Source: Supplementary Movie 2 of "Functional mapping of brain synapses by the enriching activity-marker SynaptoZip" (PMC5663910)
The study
The authors built a genetically encoded reporter intended to follow synaptic vesicle cycling. The vesicle protein VAMP-2 carries a bait peptide inside the vesicle lumen and eGFP on its cytosolic end (this version is called GZ). The bait is designed to bind a small dye-labelled peptide, Synbond (SB), supplied in the surrounding fluid. They test it in cell lines, neurons and rat brain.

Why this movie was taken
It is part of the tests in cultured rat hippocampal neurons. It shows presynaptic boutons along a single axon expressing GZ, imaged live by confocal microscopy at 24 °C. Top panel: GZ (green). Bottom panel: SB-Alexa647 (5 nM when in the bath), in a 'hot' colour map. A small white square at the top left marks periods when the neuron is made to fire action potentials (trains of 10 at 10 Hz, with 4 s pauses). One frame every 10 s; the printed clock runs from 0'10'' to 19'50''. Scale bar 4.11 µm.

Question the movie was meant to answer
Does the SB signal at GZ-expressing boutons change over time, and does any change relate to action potential firing?

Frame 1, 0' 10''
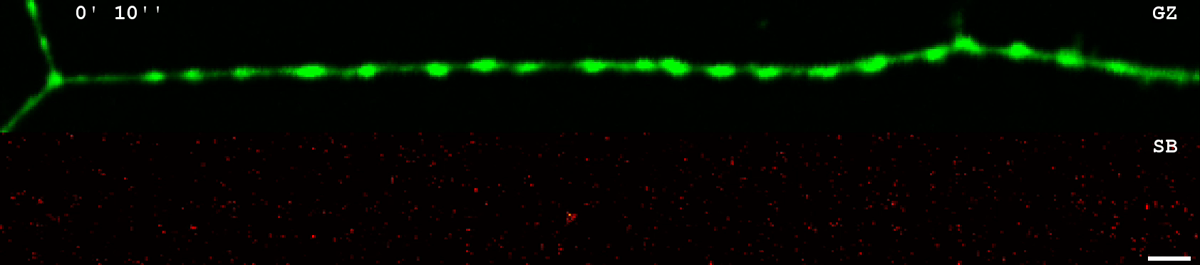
This axon carries a string of presynaptic boutons, swellings where synaptic vesicles gather, and it is at rest: no stimulation mark is showing. GZ is concentrated in about twenty boutons and fainter in the thin shafts between them and at a branch point, as expected for VAMP-2, which is enriched on vesicles but also present in the axonal membrane (for synaptobrevin-pHluorin, PMC6533288) and on carriers in transit. Because eGFP sits on the cytosolic end, GZ shows where the reporter is, largely regardless of whether a vesicle is fused or closed.

The bait faces the vesicle lumen, so a closed vesicle should hide it from SB in the fluid. In presynaptic terminals generally, an action potential opens calcium channels, calcium triggers SNARE-driven fusion, and the lumen briefly becomes outside surface; endocytosis then retrieves VAMP-2 and rebuilds the vesicle. Bound SB could be carried inside with it. The experiment asks whether firing therefore loads boutons with SB. VAMP-2 already stranded on the surface, or spontaneous fusion, could also bind SB without firing.

For now the boutons have no detectable SB: that channel holds scattered speckle, probably detector noise, and one slightly brighter speck beside the axon, but no trace of the axon itself. The frame cannot tell whether SB is absent from the bath or present but unbound, since 5 nM free dye may be too dim to see.

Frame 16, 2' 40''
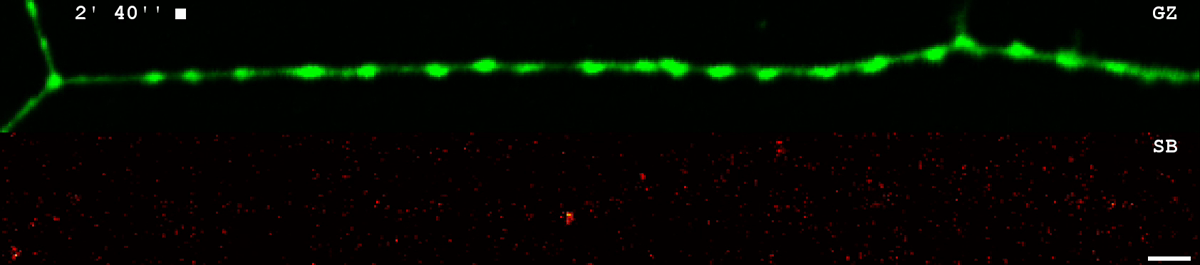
The neuron is now being driven to fire, yet its boutons have gained no clearly detectable SB. The stimulation mark comes on at 1'30'', so about 70 s of repeated trains have passed. In hippocampal terminals generally, such trains make vesicles fuse and expose their lumens, so bait has probably reached the surface here, although this movie does not show fusion directly. The simplest guess is that SB is not yet in the bath and this is a firing-only control; too little binding to detect, or failed stimulation, would look the same.

GZ stays concentrated in the same boutons, so any VAMP-2 exchange with the surface causes no obvious net loss. These bright boutons also cast no matching pattern in the SB channel, which argues against eGFP bleed-through.

The SB speck beside the axon persists, but it predates firing and lies off the boutons, so it is probably debris or stuck dye.

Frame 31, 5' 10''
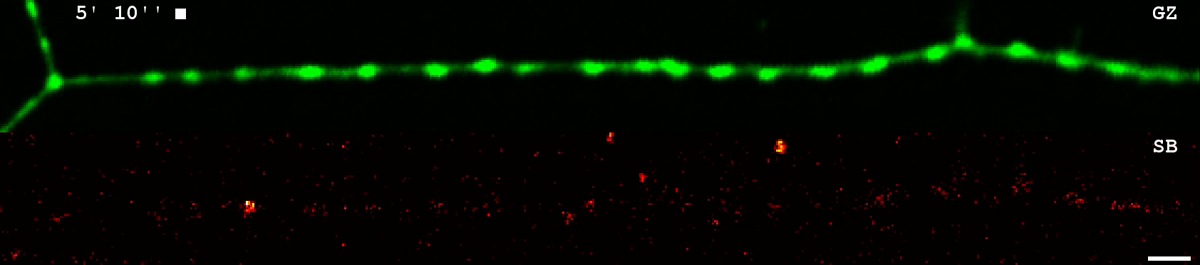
The boutons are probably starting to capture SB. The SB channel now holds faint, patchy signal that follows the axon's course and clusters at several GZ boutons, clearest in the stretch beyond the rise and weaker elsewhere. It builds gradually from about 3'10'' and is still near the noise. Dye has therefore probably reached the fluid, which weakens my earlier guess of a firing-only control. Exposed bait binding SB would explain this, but the signal cannot show whether SB is on the surface or inside recycled vesicles.

One of the dimmer boutons, the third from the main branch point, loads far faster than the rest: an SB spot overlapping it emerges around 4'00'' and climbs steadily through 5'10''. That is out of proportion to its GZ, so this bouton may expose unusually much bait. A dye clump stuck there is also possible, because spots away from the axon grow at a similar pace without visible GZ.

GZ is stable, so the reporter has not simply accumulated. Firing continues throughout, so its contribution cannot yet be separated from dye arrival and time.

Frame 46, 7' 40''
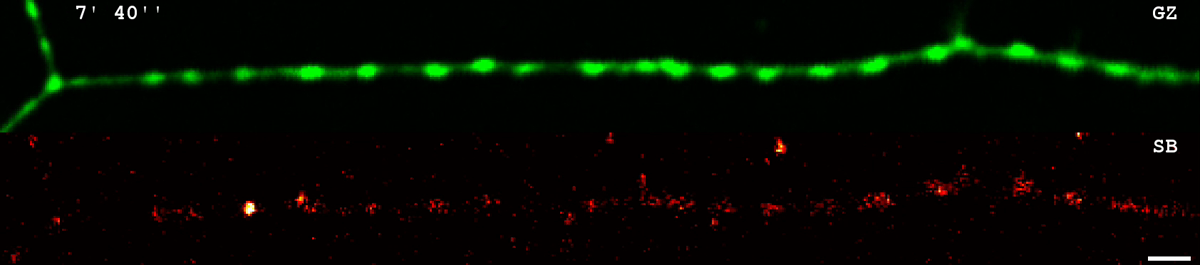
The boutons are gathering SB faster and faster, and the pattern now follows the reporter: most GZ boutons from the branch point onward carry matching SB patches, while the shafts between them stay weaker. Summed over the boutons, SB above background is roughly four times that at 5'10''. This strengthens the case for bait capture over noise. Patches grow denser in the same places, with no sudden jump, as expected if bait is exposed a little at a time, vesicle by vesicle. Slow binding of 5 nM dye to bait already on the surface could look similar, although a fixed pool in steady dye should load at a falling rate, so the acceleration suggests that bait or dye is still being added. GZ is steady, so added reporter does not explain the gain.

Firing was still marked at 7'30'' and has stopped by 7'40''. SB does not fall, but one frame after firing cannot show whether loading has changed pace.

The dim bouton with the brightest SB spot keeps climbing until about 7'00'' and then slows; its disproportion to GZ still allows a dye clump. Another spot strengthens at a neighbouring bouton's edge, and bright spots off the axon show continuing nonspecific sticking.

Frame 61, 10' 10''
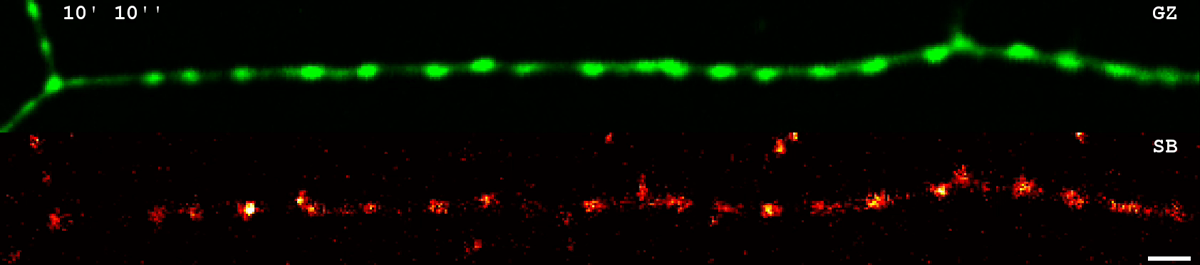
The boutons load SB faster after firing stops than they did during it. No stimulation mark shows from 7'40'' to 10'10'', yet SB above background nearly triples over the string and rises at every bouton, most of all towards 9'20'' to 10'10'', when the rate is more than twice that of the last minute of firing. GZ is steady, and neither the background speckle nor the older off-axon spots rise to match, so extra reporter or a general brightening is unlikely.

SB capture therefore does not require ongoing firing, but this is not evidence against firing either, because the rise follows directly after six minutes of trains. Bait left on the surface by that firing could still be binding 5 nM SB. In other hippocampal neurons many vesicle proteins stay at the surface for more than 20 s after fusion (PMC5959719). Simple binding to a fixed pool should slow with time, though, so the acceleration needs something more: perhaps continued spontaneous or delayed fusion, stranded VAMP-2 gathering back at boutons, or dye still mixing into the bath.

The dim bouton with the brightest SB gains only about a third while its neighbours catch up, partly because its core is near the top of the display range. New off-axon spots show that some SB still adheres nonspecifically.

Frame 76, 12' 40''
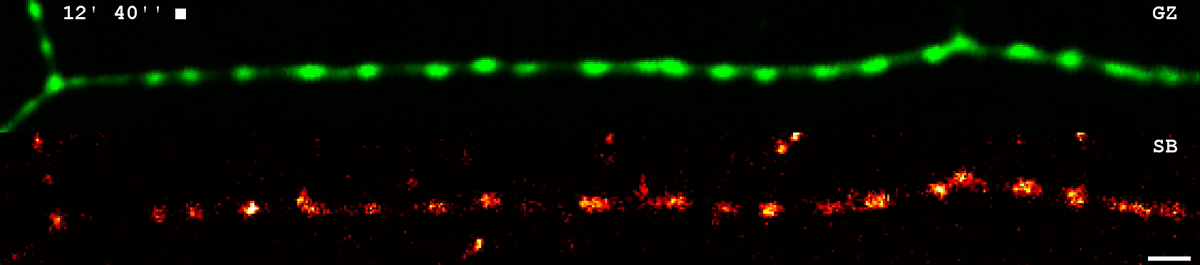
The boutons' SB gain slows sharply at rest, then picks up again at some of them as firing returns. The fast loading continues to about 10'40'' and then falls to roughly a sixth of its peak rate by 10'50'' to 11'30'', suggesting that the wave of capture that followed the first trains has nearly run its course, perhaps because readily accessible surface bait is close to filled. The stimulation mark returns at 11'40'', and by 12'40'' SB is denser at a bright mid-axon bouton, its brighter neighbour toward the first branch point, the crest of the rise and the large GZ-rich bouton. GZ is steady, so more reporter does not explain this.

Renewed fusion probably exposes fresh lumenal bait, which supports a firing-linked explanation. The link is tentative: the mid-axon and crest boutons were already gaining before the mark, most boutons have not yet responded, and only about a minute of firing is shown. A dim bouton between the two mid-axon ones gains little, which could reflect fewer releasable vesicles or simply less reporter.

One off-axon spot also brightens, but starting before the mark, while another fades, so nonspecific sticking does not track firing.

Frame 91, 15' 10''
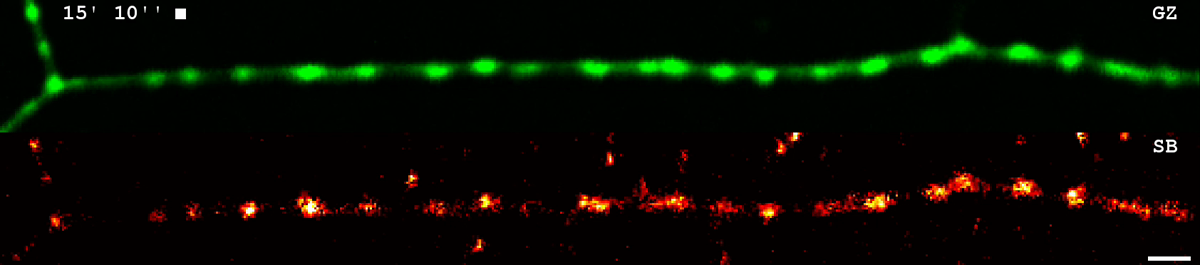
Most boutons keep gaining SB while the trains continue, slowly and unevenly. From 12'40'' to 15'10'' SB above background rises by about 30% over the string, and roughly three-quarters of the boutons share in it, including the mid-axon pair and the boutons around and beyond the rise. Loading now runs well above its pace in the last minute of rest, which fits fresh bait being exposed by renewed fusion, a little per train. A few boutons do not follow: the one nearest the main branch point loses about a quarter of its SB, and the dim one with the early bright spot stays flat. GZ rises by under a tenth, too little to explain the gain.

The large, GZ-rich bouton that earlier had an SB spot at its edge stands out. From about 14'00'' its centre brightens, and its SB roughly doubles through 15'10'' without a comparable GZ gain. Vesicles there may be exposing more bait and retaining SB. The late, localised rise could also be dye sticking, since off-axon spots grow over a similar minute or two.

Such spots near the axon brighten by about 13'10'' and then persist, showing that SB also gathers without visible reporter while the neuron fires.

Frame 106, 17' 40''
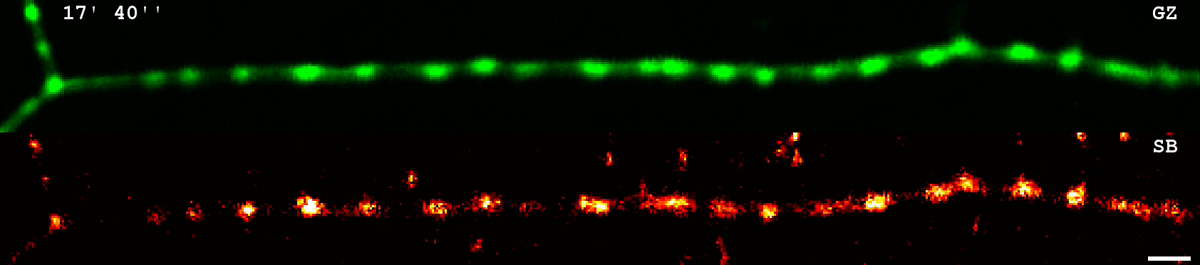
The boutons load SB faster again once firing stops. The stimulation mark is last seen at 15'50''; after a short lag, SB climbs from about 16'30'' at more than twice its rate during the trains and is still climbing at 17'40''. Over this interval SB above background rises by about a third across the string. The gain is widespread: the second bouton beyond the large GZ-rich one nearly doubles, and its neighbour, the mid-axon boutons, most of the next ones along to the rise and the branch point itself also thicken. GZ does not rise after firing ends, so neither more reporter nor sharper focus explains it.

This repeats the first rest, when loading also quickened after the trains ended. A second such wave makes chance or simple dye arrival less likely and suggests a delayed consequence of firing. Bait stranded on the surface by the trains may bind SB over minutes and be gathered back at boutons; spontaneous or delayed fusion may add to it. Retention fits either tight surface binding or SB enclosed in recycled vesicles; without a dye washout or a surface quench, these look alike.

The large GZ-rich bouton keeps its bright core and still gains a little, though its core is at the top of the display range. Off the axon, a new spot grows while another fades, so nonspecific sticking does not follow this wave.

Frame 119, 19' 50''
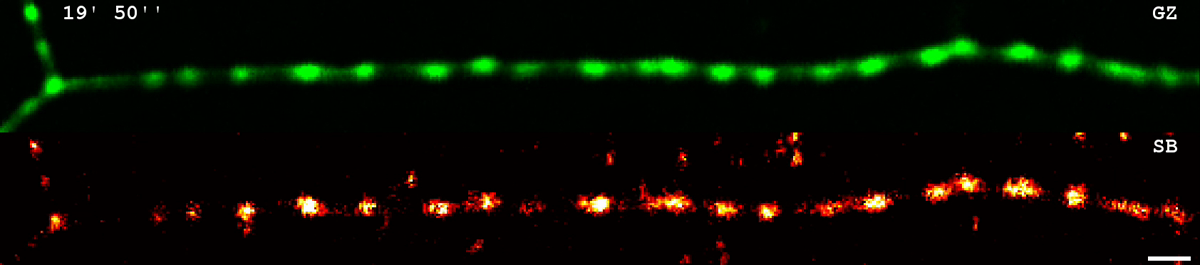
The boutons finish this wave of SB capture and then nearly level off. No stimulation mark shows. Fast loading carries on to about 18'10'' and then slows to around a third of its peak rate. By 19'50'' SB above background is about a sixth higher than at 17'40''. About half the boutons share in the gain, most clearly the second bouton beyond the large GZ-rich one, the bouton just before the mid-axon pair, the crest of the rise and the next bouton beyond it; the rest change little. GZ falls slightly, so reporter build-up is not the cause. Several SB cores are at the top of the display range, so gains there are underestimated.

The slowing matches the end of the first rest, so each firing period has been followed by a surge and then a near-plateau. That is what a limited supply of newly accessible bait would give, filling over minutes at 5 nM, although ongoing spontaneous fusion could explain the slow tail.

Over the whole movie, SB goes from undetectable to a pattern matching GZ boutons, which supports bait capture. Its timing suggests a delayed link to firing, but one neuron without an unstimulated comparison cannot prove it. The persistent signal could be surface-bound or inside recycled vesicles, and persistent off-axon spots show some nonspecific sticking.

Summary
This axon's boutons concentrate GZ, whose VAMP-2 bait is hidden from bath SB while vesicles are closed. Fusion should expose the bait, and endocytosis could carry bound SB inside; neither step is directly visible here. Before firing the boutons have no detectable SB. During the first firing period (1'30'' to 7'30'') faint SB follows the axon from about 3'10'' and gathers at an increasing rate. After firing stops it rises faster still, nearly tripling by 10'10'' at essentially all boutons, then almost levels off by 11'30''. During the second firing period (11'40'' to 15'50'') about three-quarters of the boutons gain slowly, the large GZ-rich one most. After that period loading again more than doubles in rate, peaks around 17'00'' to 18'00'', and slows by 19'50''. GZ changes by only about a tenth and does not rise during the surges, so reporter build-up does not explain them. Gradual bait capture does, through surface binding, vesicle cycling or both.

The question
SB at GZ boutons clearly increases: it is absent at 0'10'', faint at 5'10'', matches most boutons at 10'10'' and is more than twice as strong again at 19'50''. It also relates to firing in time, but with a delay. Loading begins during the first trains, resumes with the second, and both times speeds up after the trains end before slowing some three minutes later. The off-axon spots and background do not share these surges. The lag means that SB is not captured only at the moment of fusion; bait stranded on the surface, delayed or spontaneous fusion, and slow binding at 5 nM may all contribute. This is one axon, and when SB entered the bath is not shown, so the first wave may include dye arrival. An unstimulated neuron with SB, and one without the bait, would test causation. Retention after firing does not prove internalisation.

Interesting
The fastest loading comes one to two and a half minutes after each firing period ends. Filling of a fixed surface pool should slow from the start, so something else must keep supplying bait or SB: perhaps stranded VAMP-2 regathering at boutons, or continued fusion. Confidence: fairly high for the delay, low for the cause. Test: repeat with release or endocytosis blocked, then apply a membrane-impermeant Alexa647 quencher to distinguish internal SB.

SB is not proportional to GZ. A dim bouton near the main branch point is bright in SB by 5'10'', another dim one mid-axon stays weak, and the large GZ-rich one doubles late, from about 14'00''. Release varies widely among boutons of one axon (PMC3457933), so they may cycle different amounts of VAMP-2, though stuck dye could explain the first and last. Confidence: moderate for the mismatch, low for the cause. Test: measure SB/GZ ratios, then image a pH-sensitive VAMP-2 reporter in the same boutons.

Spots on the side branch at the main branch point match its GZ boutons, so some spots I had treated as off-axon may be genuine loading. Others lack visible GZ and persist, perhaps on debris or unlabelled cells. Confidence: fairly high for the match. Test: use scrambled SB, bait-free VAMP-2 and a membrane stain.

